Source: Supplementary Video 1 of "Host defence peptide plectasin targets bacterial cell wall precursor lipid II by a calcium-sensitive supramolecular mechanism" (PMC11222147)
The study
The authors use solid-state NMR, atomic force microscopy and activity assays to ask how plectasin, a fungal host defence peptide that binds the bacterial cell wall precursor lipid II, acts on membranes, and test the roles of calcium and membrane composition.

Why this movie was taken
It is one of the first high-speed AFM recordings, on the simplest membrane used. There are no cells: a supported bilayer of the zwitterionic lipid DOPC with 1% lipid II lies on mica in buffer without calcium, and 1 µM plectasin is added. Other recordings add calcium or use other lipids. Single panel. There is no fluorescent marker; the image is surface topography, and by the usual AFM convention brighter means higher, though no height scale is shown. No label marks which areas are bilayer or mica. The stated imaging rate is 1 frame per second; the printed clock runs from 0 to 1038 s, relative to plectasin addition. Many frames in the file are repeats. Scale bar 100 nm.

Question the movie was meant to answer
Does the surface of a lipid II-containing bilayer change after plectasin is added without calcium, and if so when, where and how?

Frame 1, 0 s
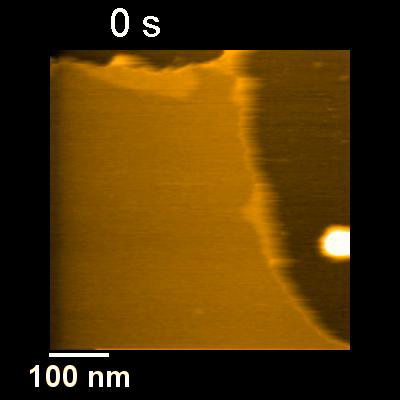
The system is a minimal stand-in for a bacterial membrane: a fluid DOPC bilayer on mica, with about one lipid in a hundred being lipid II, the anchored precursor that carries cell wall building blocks across the membrane. In bacteria, plectasin is known to bind lipid II around its pyrophosphate and so withhold it from wall synthesis. The study asks what happens on the membrane after that binding. With no calcium, no anionic lipid and no enzymes here, any response should come mainly from plectasin, lipid II and DOPC.

At time zero the bilayer is probably the broad, higher plateau, ending at a curved edge beside lower, bare mica. Its interior is nearly featureless, with no clusters or fibrils. That fits lipid II dispersed and diffusing too fast, and standing too little above DOPC, to be resolved, though it doesn't prove even mixing. A raised band already follows parts of the margin; it could be lipid reorganised at the edge, adsorbed material or very early peptide, and the smear on its mica side is partly the tip tracking a step down. The tall body on the lower area is probably an unfused vesicle or aggregate. This is the baseline for judging later change.

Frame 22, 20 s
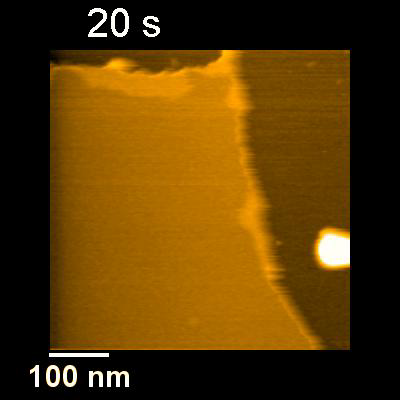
Plectasin has not yet produced any resolvable structure on the bilayer. The interior stays smooth through 20 s, with no clusters, fibrils or pits. This doesn't rule out binding: the peptide is only about 4.4 kDa, and single plectasin-lipid II complexes diffusing in fluid DOPC would probably blur out at about one frame per second. What is missing is assembly into something large or slow enough to image, either because too little peptide has reached the surface or because assembly has a nucleation lag.

The raised patches along the margin keep nearly the same outlines and show no clear growth, so they are lasting material rather than a passing tip effect. Because they are there in the first view, they have no peptide-free baseline: they could predate plectasin or have formed just before imaging. A similar raised rim is present within the first seconds of the authors' recording with calcium chelated by EDTA, so that movie doesn't settle their origin either.

The lower margin straightens between 0 and 4 s, then holds. The patches and the tall body shift together, so much of this is drift; a small early edge retraction can't be excluded, but no continuing loss of bilayer follows.

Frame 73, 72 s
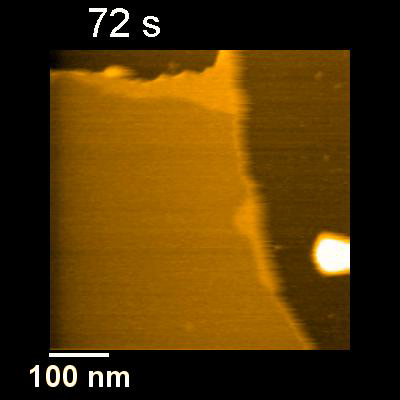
The raised material at the membrane edge behaves like a fluid and is already growing. The broad patch along one margin and the smaller patch around the corner begin separate. At 28 s the broad patch's blunt end abruptly tapers and a thin strip links the two along the mica edge, leaving a notch of plain bilayer beneath it. The notch narrows by 56 s and closes by 60 s, and by 72 s one smooth front fills the corner. Merging and smoothing within seconds suggests mobile molecules and a boundary tension that shortens the front, and argues against a rigid peptide crust. The patch farther along the edge also changes outline, bulging inward.

The earlier note made the patches sound fixed in shape; they persist, but they flow. Redistribution contributes, but the broad patch loses only a few hundred square nanometres while the corner gains nearly 3,000, so the raised area rises by roughly a quarter between 20 and 72 s. Plectasin–lipid II complexes may be collecting here, but a pre-existing lipid phase drawing in lipid, or a lifted edge, would also fit.

The bilayer interior remains smooth, and the edge shifts largely with the tall body, so membrane loss isn't evident.

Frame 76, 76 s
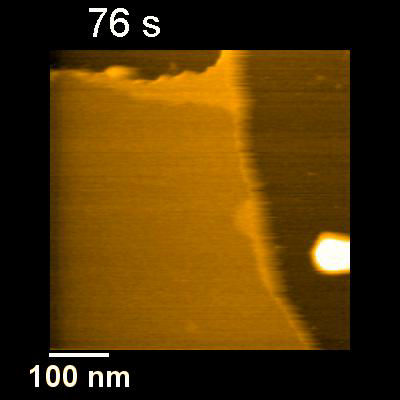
The bilayer keeps the same basic organisation between 72 and 76 s: a smooth interior with raised, mobile material along its edge. At 74 s the apparent height jumps along whole scan lines, over bilayer and mica alike, so this is a disturbance of the tip or stage and not a wave of peptide binding or membrane swelling. By 76 s the edge, the patches and the tall body are all back in place, and the bilayer shows no tear or hole.

The raised phase still seems to be adjusting its boundary. The front across the corner slopes less steeply, and the corner itself fills slightly less than at 72 s, while the patch farther along the edge hardly changes. That would fit a fluid domain relaxing after the merger, with material redistributing and no clear growth, but the shift is small and the disturbance could have contributed. The slightly wider mica-side smear isn't evidence of bilayer spreading. Plectasin assembly within the interior remains undetected.

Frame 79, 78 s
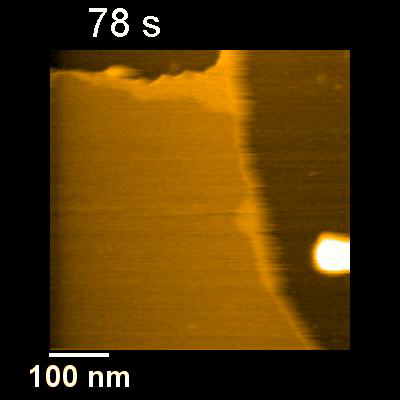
The raised phase at the membrane edge keeps reshaping, and its front doesn't simply settle after the merger. Between 76 and 78 s the smooth slope across the corner becomes a shallow step: the raised material fills a little more of the corner, while the stretch beside it draws back toward the upper margin by roughly 10 nm. The tall body hardly moves, so drift alone doesn't explain opposite shifts along one front.

Gain in one place and loss beside it suggest mobile molecules being redistributed, with no clear net growth. A fluid domain with low boundary tension would probably fluctuate like this, though the scanning tip could also push soft material about. This weakens the earlier reading of steady relaxation toward a smoother front.

The patch farther along the edge shows no reliable change, as scan-line noise crosses it. The bilayer interior remains smooth and intact, so plectasin still hasn't formed resolvable assemblies there.

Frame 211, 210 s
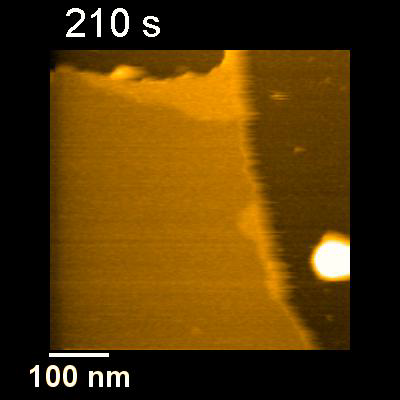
The raised phase at the corner keeps gaining area, not just reshaping. Between 78 and 210 s its front fills the earlier step and thickens into a broad wedge. Midway along, it advances into the bilayer by about 15-20 nm, more than the roughly 5-10 nm drift of the tall body. Most of this comes in the first minute or so, then slows. Unlike the brief exchange at 76–78 s, no equal loss is evident beside it, so material is being added as well as redistributed.

Plectasin binding lipid II and collecting complexes into a taller, fluid edge domain would fit, with supply from the surrounding bilayer setting the pace. A pre-existing phase drawing in lipid, or material from out of view, could do the same.

The smaller patch barely grows, while the edge band below it becomes slightly more prominent. The interior still shows no clusters, and the membrane isn't breaking up.

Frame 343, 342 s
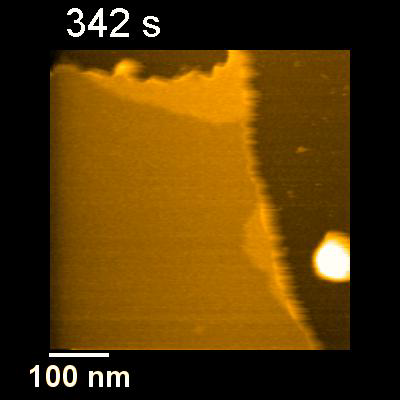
The smaller patch on the mica-facing margin becomes the active site, while the corner wedge nearly stalls. The patch changes little until about 300 s, then lengthens along the edge from roughly 60 to 100 nm, mostly in a sudden step between 326 and 332 s. Its inner front hardly enters the bilayer. The edge beside and below it moves onto the mica by up to about 15 nm, most of it before that step, against only 2-3 nm drift of the tall body.

The raised band below spreads farther along the margin first, then narrows as the patch broadens, so band material probably flowed into the patch. Incoming plectasin-lipid II complexes could add to it, but these frames can't separate supply from rearrangement. The outward edge suggests local membrane spreading, perhaps because added material lowers edge tension, although tip interaction could contribute.

The upper margin becomes more scalloped, possibly partly from a sharper tip by 342 s. The interior stays smooth and unbroken, so visible reorganisation remains confined to the edges.

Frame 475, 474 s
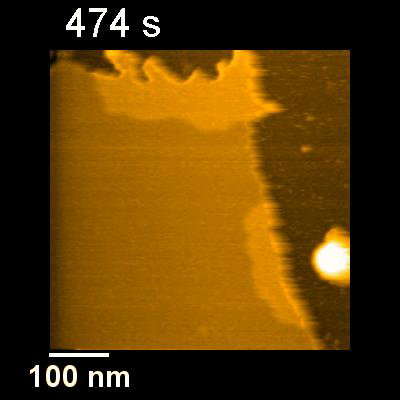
The raised phase now grows at both edge sites, so the corner wedge's stall was only a pause. Between 364 and 368 s the wedge abruptly bulges about 20 nm into the bilayer near the corner, and a spur appears on its mica side in the same seconds. Between 408 and 416 s its thinner flank fills in, advancing some 30 nm, and by 474 s this makes a broad, blunt-ended band. The smaller patch follows, mainly after 430 s, stretching along the edge to about 200 nm and widening at its lower end. No matching loss appears elsewhere, which favours net recruitment, and the sudden steps suggest that the front is held and then released, though the scanning tip could trigger them.

The raised phase also pushes onto the mica as lobes along the upper margin, and the spur reaches roughly 45 nm. The plain edge between the patches hardly moves, tying spreading to this phase rather than to drift, though the tip may sharpen the spur.

Plectasin–lipid II complexes feeding an edge domain would fit. The phase covers about a fifth of the visible bilayer, so with 1% lipid II it probably contains much DOPC or draws from beyond view. The interior stays smooth and unbroken.

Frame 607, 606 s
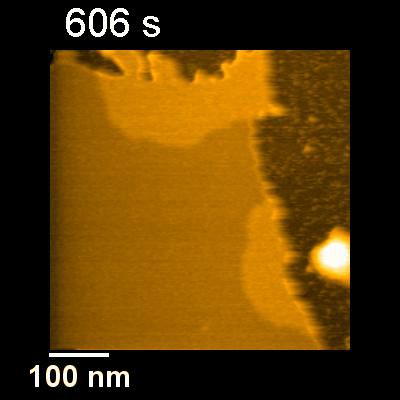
The raised phase keeps recruiting material at both edge sites, growing sideways at nearly constant height, which favours a layer of fixed thickness over stacked peptide. The corner domain's inner front becomes a broad bulge, advancing about 45 nm midway along, mostly by 562 s, while its contact with the bilayer edge barely moves. Part of this is reshaping, but the area clearly increases. The smaller patch widens most in its lower half, by roughly 20-25 nm. It goes through an angular front at 540 s and a two-lobed one at 562 s, then rounds into a crescent, so boundary tension still smooths fluid material as it grows.

The corner margin above the spur spreads about 15-20 nm onto mica, and lobes narrow the gaps along the upper edge; the plain edge hardly moves.

Mica becomes speckled after about 540 s. Plectasin or shed lipid may be adsorbing loosely there, though tip noise could contribute. The bilayer interior stays smooth and unbroken, apart from one faint spot that doesn't grow.

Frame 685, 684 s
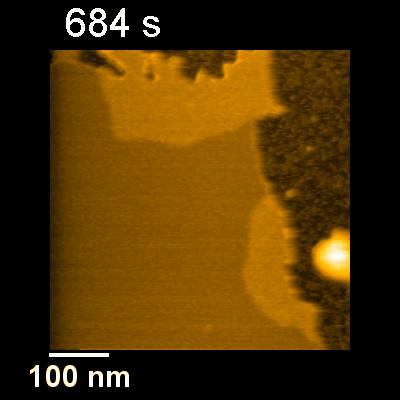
The raised phase now spreads mainly outward onto mica, while its advance into the bilayer nearly stops. The smaller patch sends a lobe about 15 nm onto mica from its lower end, mostly between 632 and 644 s, and it persists. Its mid-margin also gains roughly 10 nm, but its inner front stays put; the tall body moves only 2-3 nm. Along the upper edge, lobes narrow one mica cleft and nearly bridge another, leaving a small pit.

The corner domain's front shifts little overall, alternating between angular and rounded outlines as mobile material would. Recruitment from the bilayer may be slowing as free lipid II or plectasin runs low, although this could be another pause. Plectasin-rich lipid may wet mica more readily than plain DOPC, which would explain edge spreading without more growth inward.

A particle appears on mica beside the patch's upper tip by 620 s and stays, and mica speckling becomes denser, favouring some adsorption, though tip noise isn't excluded. The bilayer interior remains smooth and unbroken.

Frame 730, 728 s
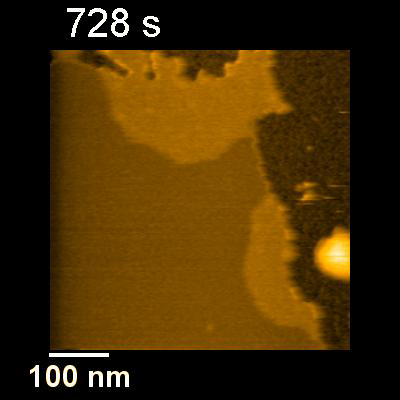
The corner domain resumes growth into the bilayer, so the stall was a pause and the earlier suggestion that free lipid II or plectasin was running low loses support. Redistribution seems to come first: between 692 and 706 s a central bulge pushes inward while the domain's far inner corner rounds off and the flank nearest the mica edge hollows. By 714 s that flank refills without the bulge shrinking, so the area then increases. The front ends roughly 30 nm deeper midway along, and by 728 s its contact with the bilayer edge, nearly fixed before, has slid about 30 nm along it.

Shuffling then filling fits a fluid, probably plectasin–lipid II-rich domain that reshapes in seconds and recruits in bursts, although tip forces could help move its front.

The smaller patch hardly changes, so the sites grow independently. The corner spur gains only about 10 nm on mica. The particle on mica breaks into streaks at 728 s, suggesting loosely held material being dragged. The bilayer interior remains unbroken.

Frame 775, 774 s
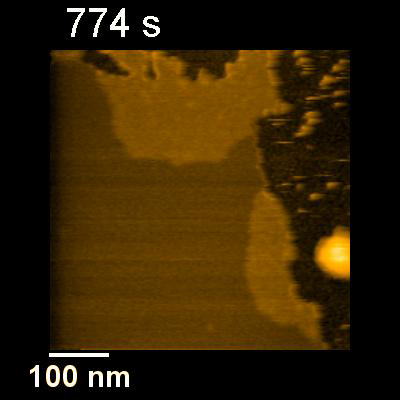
Mobile material now collects on the bare mica while the membrane itself changes modestly. Small clumps appear beside the smaller patch's tip by 736 s, are mostly gone by 744 s, then turn up elsewhere along the margin and stay plentiful through 774 s. Most change place between views and many are streaks, so they are weakly held and probably pushed by the tip. The particle noted earlier, or one at its site, stays put. Plectasin aggregates adsorbing to negatively charged mica, or lipid and peptide shed from the edge, would both fit; no clump is seen settling on the plain bilayer, and the nearby edge doesn't clearly retreat.

The corner domain's smooth surface begins to roughen: faint bumps stand out by about 770 s, while plain bilayer stays flat. They could be peptide-rich clusters forming within it or, since mica clumps multiply over the same interval, loosely adsorbed material. The domain also gains a little area, mainly between 736 and 744 s: its shoulders fill while its deepest point barely moves, turning the bulge into a blunt front. That fits another short recruitment burst. The smaller patch briefly bulges inward at about 760 s, then recovers; the spur gains nothing. The bilayer remains unbroken, although a faint raised spot begins to recur at the far border of the view.

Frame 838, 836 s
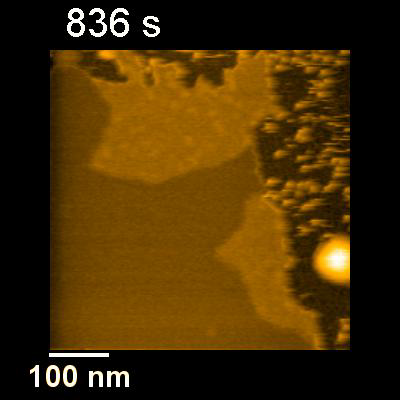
The raised phase expands into the bilayer again at both sites. The corner domain first evens out its front beside the mica edge, then from about 806 s its deepest part shifts away from that edge. The deepest point ends roughly 20-25 nm farther in, after allowing for drift, and the far flank ends as a sharp corner. No comparable loss appears, so recruitment probably adds to redistribution.

The smaller patch makes only a passing bulge until, within the single 2 s step from 834 to 836 s, a wedge about 45 nm long juts inward. The corner domain sharpens and the whole view jumps by about 10 nm in the same step, so a disturbance by the tip or stage probably triggered both, and the coincidence says little about a shared supply. Such points should round off in a fluid domain, so low boundary tension, local pinning or tip drag is likely.

Clumps crowd the mica, gathering at the spur and the patch's upper tip. The bumps on the corner domain become plainer, possibly peptide-rich clusters or weakly adsorbed material. The plain bilayer remains smooth and unbroken, apart from the faint raised spot at the far border of the view, which keeps its place without spreading.

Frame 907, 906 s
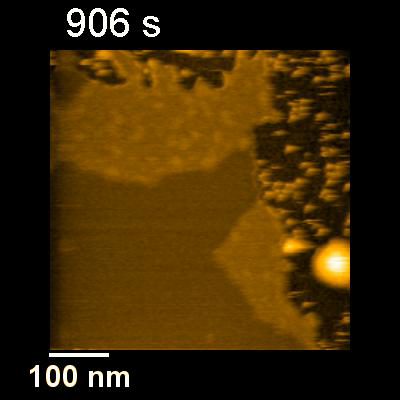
The corner domain makes its fastest large advance so far by joining raised material from beyond the view. Its far flank edges outward by 848 s, when a separate raised patch also shows at the far border, with plain bilayer between them. Flickering bridges span that gap at about 854–862 s, and by 872 s a broad band has replaced it, carrying the domain at least 80 nm sideways to the limit of view. The band then broadens, leaving a shrinking pocket of plain bilayer near the upper margin. Bridging followed by rapid widening is how two fluid domains fuse, although the deepest part of the front barely moves and no equal loss is seen, so plectasin–lipid II complexes may have been recruited as well.

The smaller patch keeps its wedge tip in place while its shoulder fills, hollows and refills, with modest lasting gain. The lasting point favours pinning or low boundary tension over brief drag.

Bumps across the corner domain become clearer, perhaps peptide-rich clusters, although no ordered lattice is resolved. A tall particle lodges on mica beside the patch by 876 s and stays. The plain bilayer is converted from its boundary, without pores or breakup.

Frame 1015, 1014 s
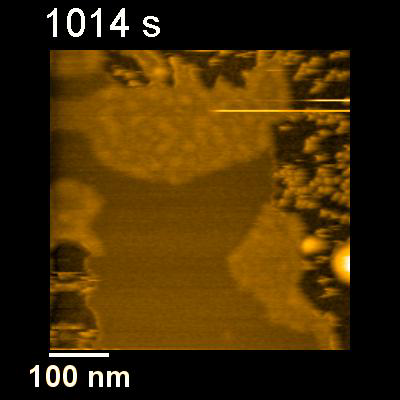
The raised phase mostly consolidates, with little further inward growth. Through 1010 s the corner domain's irregular front smooths into an arc without getting much deeper, as boundary tension in a fluid phase would do, and the smaller patch keeps its point while its lower flank fills and hollows by up to about 35 nm, so that boundary still fluctuates. The corner domain's bumps become denser and more evenly spread, fitting plectasin–lipid II clusters packing within it, though no ordered lattice is resolved. Clumps on mica also crowd together and fill gaps beside the plain edge, probably peptide or shed lipid.

Between 1010 and 1012 s the view jumps by about 35-45 nm, bringing in another raised domain beside a second mica-facing margin, and a neck of raised material leading from the corner domain beyond its old border. That supports the earlier fusion and shows that edges elsewhere host this phase too. Plain bilayer now seems to border the corner domain's far flank, where raised phase filled the view moments before. Because this appears within the 2 s jump, scan distortion is the likelier cause, though rapid rearrangement, or even membrane loss, can't be excluded. The central bilayer stays smooth and unbroken.

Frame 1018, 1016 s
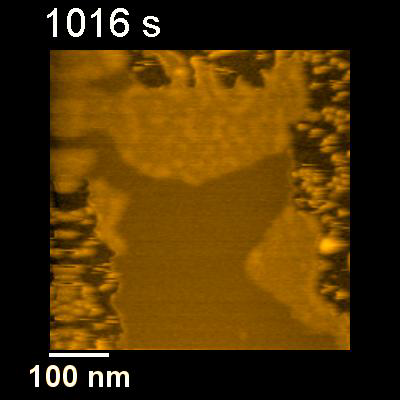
The bilayer and its raised domains change little here; most of the apparent movement is another shift of the view, about 30 nm beside the smaller patch and 40 nm at the newly seen margin. That gradient suggests scan distortion. The plain bilayer between the two mica-facing edges doesn't widen or break up, so the earlier idea of membrane loss at the new margin gains little support.

The smaller patch blunts its pointed inner tip into a curve without clear growth, as boundary tension in a fluid domain would do. The corner domain keeps its depth and bumpy texture.

At the second margin, the shift reveals more mica crowded with clumps, so adsorption isn't special to one side. Raised material there now appears as a narrow strip plus a rounded lobe, with a mica gap beside them. Part of that gap may be real rearrangement, since raised material reached farther there at 1014 s. Similar domains at several edges suggest edges favour plectasin–lipid II accumulation.

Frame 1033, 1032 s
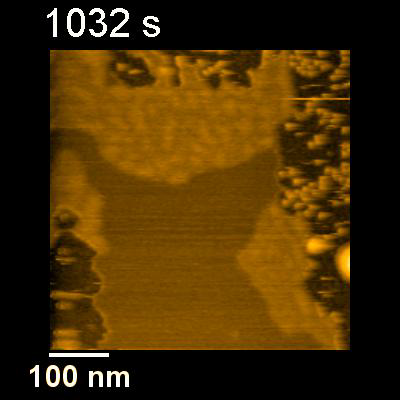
The raised phase still moves at its boundaries, with little sign of lasting new growth. At the corner domain's far flank, the dim pocket separating it from neighbouring raised material partly fills between about 1018 and 1028 s while the view stays steady, which fits fluid domains joining there; the level is uneven so close to the border. The domain's inner front barely changes once the later, roughly 20-30 nm shift of view is allowed for.

The smaller patch fills its lower flank by about 35 nm, mostly between 1026 and 1028 s, while its upper flank hardly recedes. This restores the outline it had at 1010 s, before the flank hollowed, so a reversible boundary fluctuation explains it better than fresh recruitment of plectasin–lipid II complexes. Its inner tip sharpens again, so boundary tension doesn't reliably blunt it.

At the second margin, the lobe and strip look joined after 1028 s, leaving a pit about 30 nm wide. That would fit fluid domains merging across mica, but the view and the scan stretching there change in the same moment, so real rearrangement isn't certain. Clumps on that mica thin out by 1032 s, consistent with weak attachment. The corner domain's bumps change place between views without forming a resolved lattice, and the central bilayer remains smooth and unbroken.

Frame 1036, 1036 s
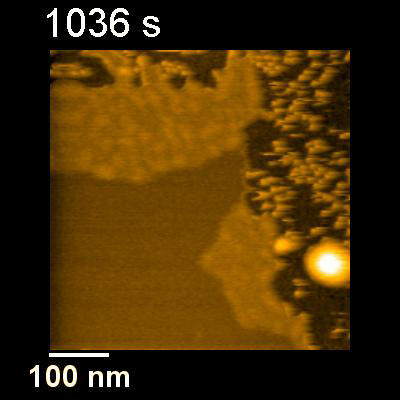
The corner domain shows no lasting conversion of bilayer here; most of the apparent change comes from the view shifting back by roughly 55–65 nm. The hollow at its far flank seems to fill by about 40 nm, mostly by 1034 s, leaving an almost level front by 1036 s. But that front matches the one seen at 1008–1010 s, before the first jump of view, to within a few nanometres along most of its length. The hollow thus came and went with the view and was probably produced largely by scan distortion or by the changed framing near the border. Over these 26 s the domain is close to steady, with neither net recruitment nor membrane loss.

The smaller patch blunts its inner tip and then partly re-forms it without clear growth, so its fluid boundary is probably fluctuating.

At the second margin, the mica gaps shrink to two small pits by 1034 s, then leave view. The pits don't match the earlier layout under simple drift, so the reported lobe–strip merger is less secure; rearrangement and scan distortion can't be separated here.

Clumps crowd the first mica area again and keep changing place, consistent with weak attachment. The central bilayer remains smooth and unbroken.

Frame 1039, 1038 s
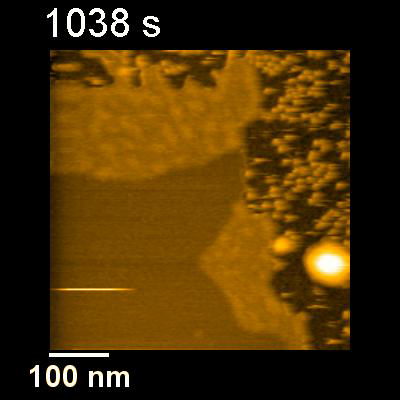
The membrane ends the recording with its raised phase nearly unchanged over the last 2 s. The corner domain keeps its front and shifting bumps. The smaller patch's sides straighten around its inner tip without clear growth, like earlier boundary fluctuation. The single bright line on the plain bilayer is probably a particle briefly meeting the tip, not an assembly.

On the mica, many clumps rearrange, but some groups keep their place and shape between views, so earlier wording made them sound too uniformly mobile; clustering may help hold them.

Across the movie, then, the surface does change without calcium: a fluid, slightly taller phase, smooth at first and bumpy later, grows in bursts from edges and converts bilayer without pores in the plain region, with steps lasting seconds separated by pauses of minutes. Plectasin–lipid II assembly is the likely cause: other work describes large carpet-like plectasin–lipid II assemblies at both low and high calcium, more ordered with more calcium [PMC13139365], and the authors' EDTA recording shows a similar raised rim spreading across the whole view in about 200 s. But edge material was present at time zero and there is no peptide-free control.

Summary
Plectasin is known to bind lipid II, and here the two meet in a DOPC bilayer lying on mica, where complexes should be free to diffuse and gather. At 0 s the bilayer interior is smooth, but slightly raised patches already line its edge. Two of them touch at 28 s and merge like a fluid by 60 s, and the raised area is up by about a quarter between 20 and 72 s. The smaller patch lengthens suddenly at 326–332 s, and both grow into the bilayer from about 366 to 606 s. Growth comes in steps of seconds, with a near-stall around 684 s, while the raised phase also spreads onto mica. Mica becomes speckled after about 540 s and crowded with clumps from about 730 s. By about 770 s the corner domain turns bumpy, and by 872 s it has joined raised material beyond the view. Raised area in view grows roughly sixfold by 1000 s. From 1012 s a second margin with raised material comes into view. Plectasin–lipid II complexes recruited at domain boundaries probably drive this, but the images cannot identify the molecules. The plain bilayer never visibly opens pores.

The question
The movie answers partly. The surface clearly changes after plectasin is added without calcium. The 0 s and 20 s views show little change, 72 s shows merging and the first measurable gain in area, and 684 s and 1014 s show large domains. Change starts at edges and advances into plain bilayer as a slightly taller phase of nearly constant height up to about 600 s, initially smooth and later bumpy; no ordered lattice is resolved. The authors' EDTA recording shows a similar raised rim spreading from an edge, so the behaviour recurs when calcium is chelated. The cause is less clear: edge material exists at 0 s, no peptide-free control is shown, and tip forces or other lipid reorganisation could contribute. Exact onset is also uncertain. After 1010 s the view shifts away and back, and the corner domain returns with nearly the same front, so the late apparent gains and losses there are mostly not real growth. Calcium's effect cannot be judged from this movie alone.

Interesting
1. Lasting growth occurs at existing raised domains, mostly along edges, with none founded in the central interior. Edges may lower a nucleation barrier or simply collect lipid II. I am confident of the location, not the cause. The authors' calcium recording shows many separate islands with no edge in view, so edges may not be needed there. Edge-free bilayers without calcium, with and without plectasin or lipid II, would test this.

2. The corner domain is smooth until about 650 s, faintly bumpy by about 770 s and densely bumpy by 870 s. Loose enrichment may precede clustering, giving assembly two stages. I am only moderately sure: clumps multiply on mica over the same interval, so adsorbed peptide or a tip change could add texture. Finer, low-force imaging, a peptide washout and labelled plectasin with single-molecule tracking would help.

3. Clumps crowd mica yet rarely, if ever, settle visibly on plain bilayer. Cationic peptide or shed lipid may prefer negatively charged mica, draining material from the membrane. I am confident of the preference, unsure of composition. Plectasin on bare mica, higher salt and labelled lipid would distinguish these sources.

